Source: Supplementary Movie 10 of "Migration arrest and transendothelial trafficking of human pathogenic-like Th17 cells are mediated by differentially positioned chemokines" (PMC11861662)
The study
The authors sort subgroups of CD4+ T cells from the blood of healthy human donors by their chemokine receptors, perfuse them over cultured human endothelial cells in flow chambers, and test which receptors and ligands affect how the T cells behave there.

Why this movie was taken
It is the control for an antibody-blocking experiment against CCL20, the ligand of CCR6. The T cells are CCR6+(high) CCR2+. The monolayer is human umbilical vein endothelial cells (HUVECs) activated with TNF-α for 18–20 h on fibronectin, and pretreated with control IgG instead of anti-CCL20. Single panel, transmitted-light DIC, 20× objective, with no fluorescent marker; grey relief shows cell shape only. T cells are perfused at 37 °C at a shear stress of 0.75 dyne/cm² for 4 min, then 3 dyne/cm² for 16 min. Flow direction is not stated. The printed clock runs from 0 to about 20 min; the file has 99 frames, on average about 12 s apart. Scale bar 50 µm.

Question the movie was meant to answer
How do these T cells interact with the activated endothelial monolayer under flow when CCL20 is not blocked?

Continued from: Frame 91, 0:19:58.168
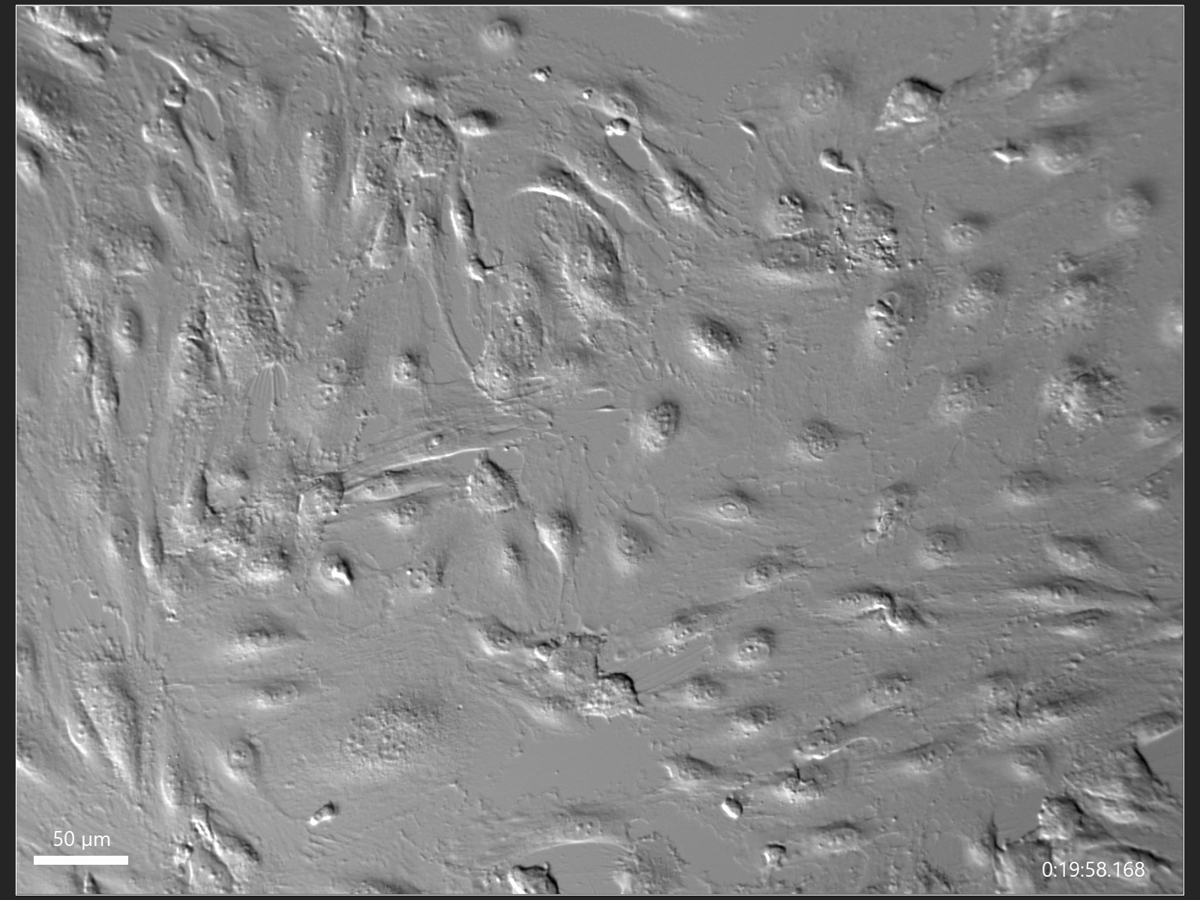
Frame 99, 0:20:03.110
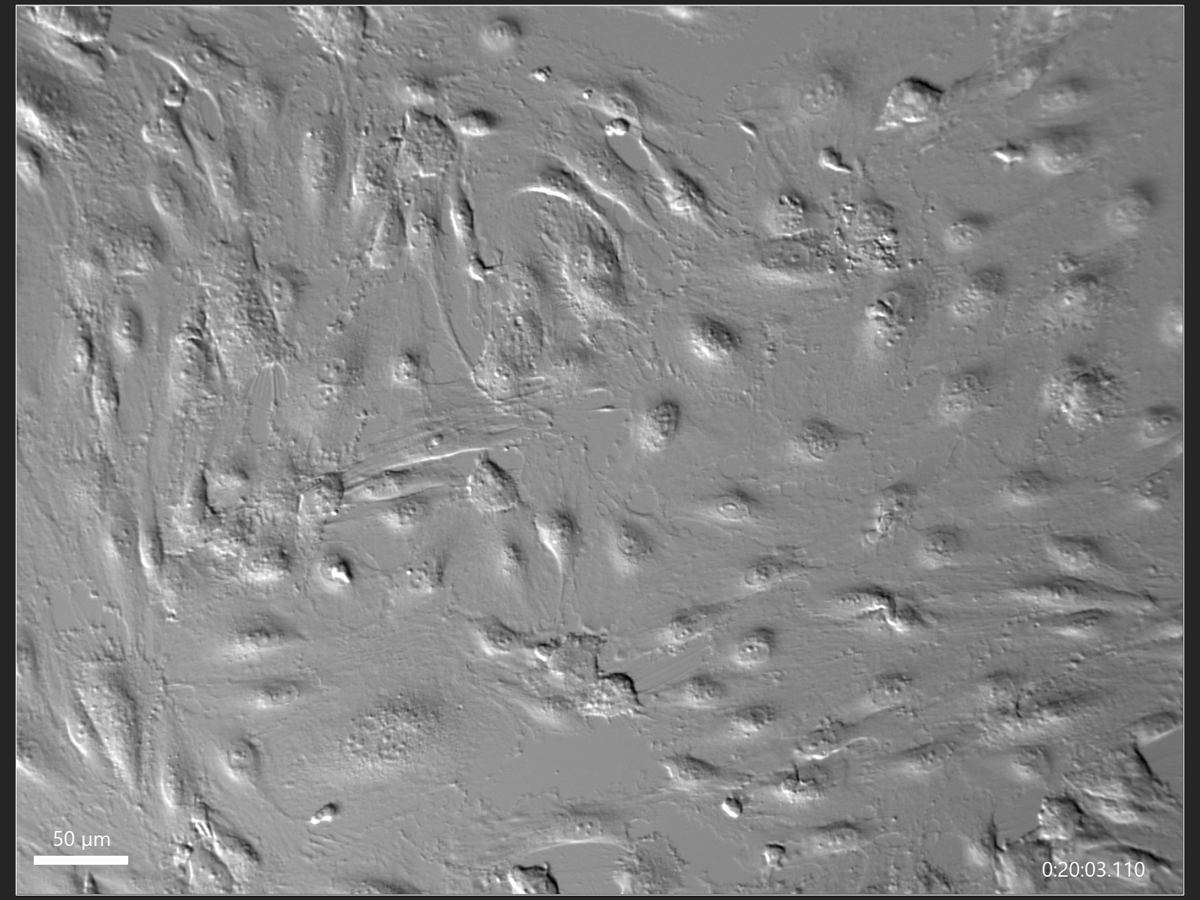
The remaining T cells hold firm over these 5 s, and some are still crawling very slowly, which fits firm adhesion rather than rolling. The T cell at the lower left creeps about 0.5 µm and the one near the granular HUVEC at the upper right about 0.3 µm, roughly 4–6 µm per minute, so the search has not stopped. The curved T cell at the lower right and the one over the lower centre-left HUVEC nucleus shift by little or nothing measurable. All keep their shape at 3 dyne/cm², probably because enough integrin bonds are engaged at any moment to balance the drag. The right-edge T cell is still only a low dark edge.

No T cell rolls through, although the frames are only about 0.6 s apart; unattached cells carried by the flow could still pass between them. The granular HUVECs show no progressive change, and the monolayer opens no gap. The run therefore ends with lasting arrest and motility shown, but diapedesis still unproven, and CCL20's share can be judged only against the blocked run.

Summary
TNF-α-activated HUVECs act as an inflamed vessel wall, and the T cells pass through capture, arrest and crawling on it. In other systems, selectins and VCAM-1 slow the cells, chemokine signals activate integrins, and actin then drives movement. None of these molecules is visible here.

At 0:00 no T cell was clearly identifiable on the endothelium. T cells first appeared by 0:43, and roughly twenty were in the field by 2:53, some brief visitors and others arrested and losing their round shape. Around ten cells per view were seen once only at 3:22–3:51; after the rise to 3 dyne/cm² at about 4 min there were two at 4:05 and none at 4:20, while most arrested cells stayed, including some still round.

From then to 20:03 few or no newcomers arrived, and the attached cells alternated between crawling, contracting and probing. One flattened by 4:49 and several more from about 11:50, but some rose again, clearly by 14:14 and 19:17, so flattening alone was not diapedesis. One that flattened by 15:54 was still low at the end. The monolayer stayed in place without obvious new gaps.

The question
The movie answers this partly. With CCL20 not blocked, CCR6+(high) CCR2+ T cells arrest on the activated endothelium (0:58–3:51), mostly resist the shear rise (4:05–4:20), and then polarise and crawl for about 16 min (7:45, 12:48, 16:52, 20:03). Rolling is only suggested, because the early frames are too far apart to separate it from brief tethering or passing cells. Diapedesis is unproven: the right-edge T cell that lost its raised body by 15:54 and persisted only as a low dark edge to 20:03 is the best candidate, but without depth it could be spread thin on top. The branched cell beside it, low by about 17:07, rose again from 19:17. CCL20's contribution cannot be judged from this run; many T cells also arrest in the paired anti-CCL20 movie, so it needs counts of each step across donors.

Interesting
First, flattening was often reversible. A T cell low from about 12:05 was a bright, compact rod by 15:26 and had flattened again over a third HUVEC nucleus by 19:46; the branched cell recovered by about 19:17. They may spread on top or withdraw probes from beneath the endothelium; movement alone does not settle it, since neutrophils that have crossed HUVECs keep crawling underneath (PMC8202084). I am fairly sure of the reversal, unsure of the depth. Confocal imaging with labelled T-cell membrane and VE-cadherin would tell.

Second, motility differed between T cells. The lower centre-left cell went about 90 µm in a nearly straight line from 7:45 to 20:03, about 7 µm per minute, while one near the upper centre stayed within roughly 10–15 µm. This could reflect different integrin or chemokine signalling, or local endothelium. I am moderately sure, as both could be followed throughout. Tracking many cells with known flow direction, with and without CCL20, CCR2 or integrin blockade, would test it.

Third, several T cells paused or flattened at HUVEC nuclei. Nuclear bulges might shelter them from flow or present more ligand, but chance is possible, so confidence is low. Dwell times could be compared with randomised positions, alongside ICAM-1 and CCL20 staining.

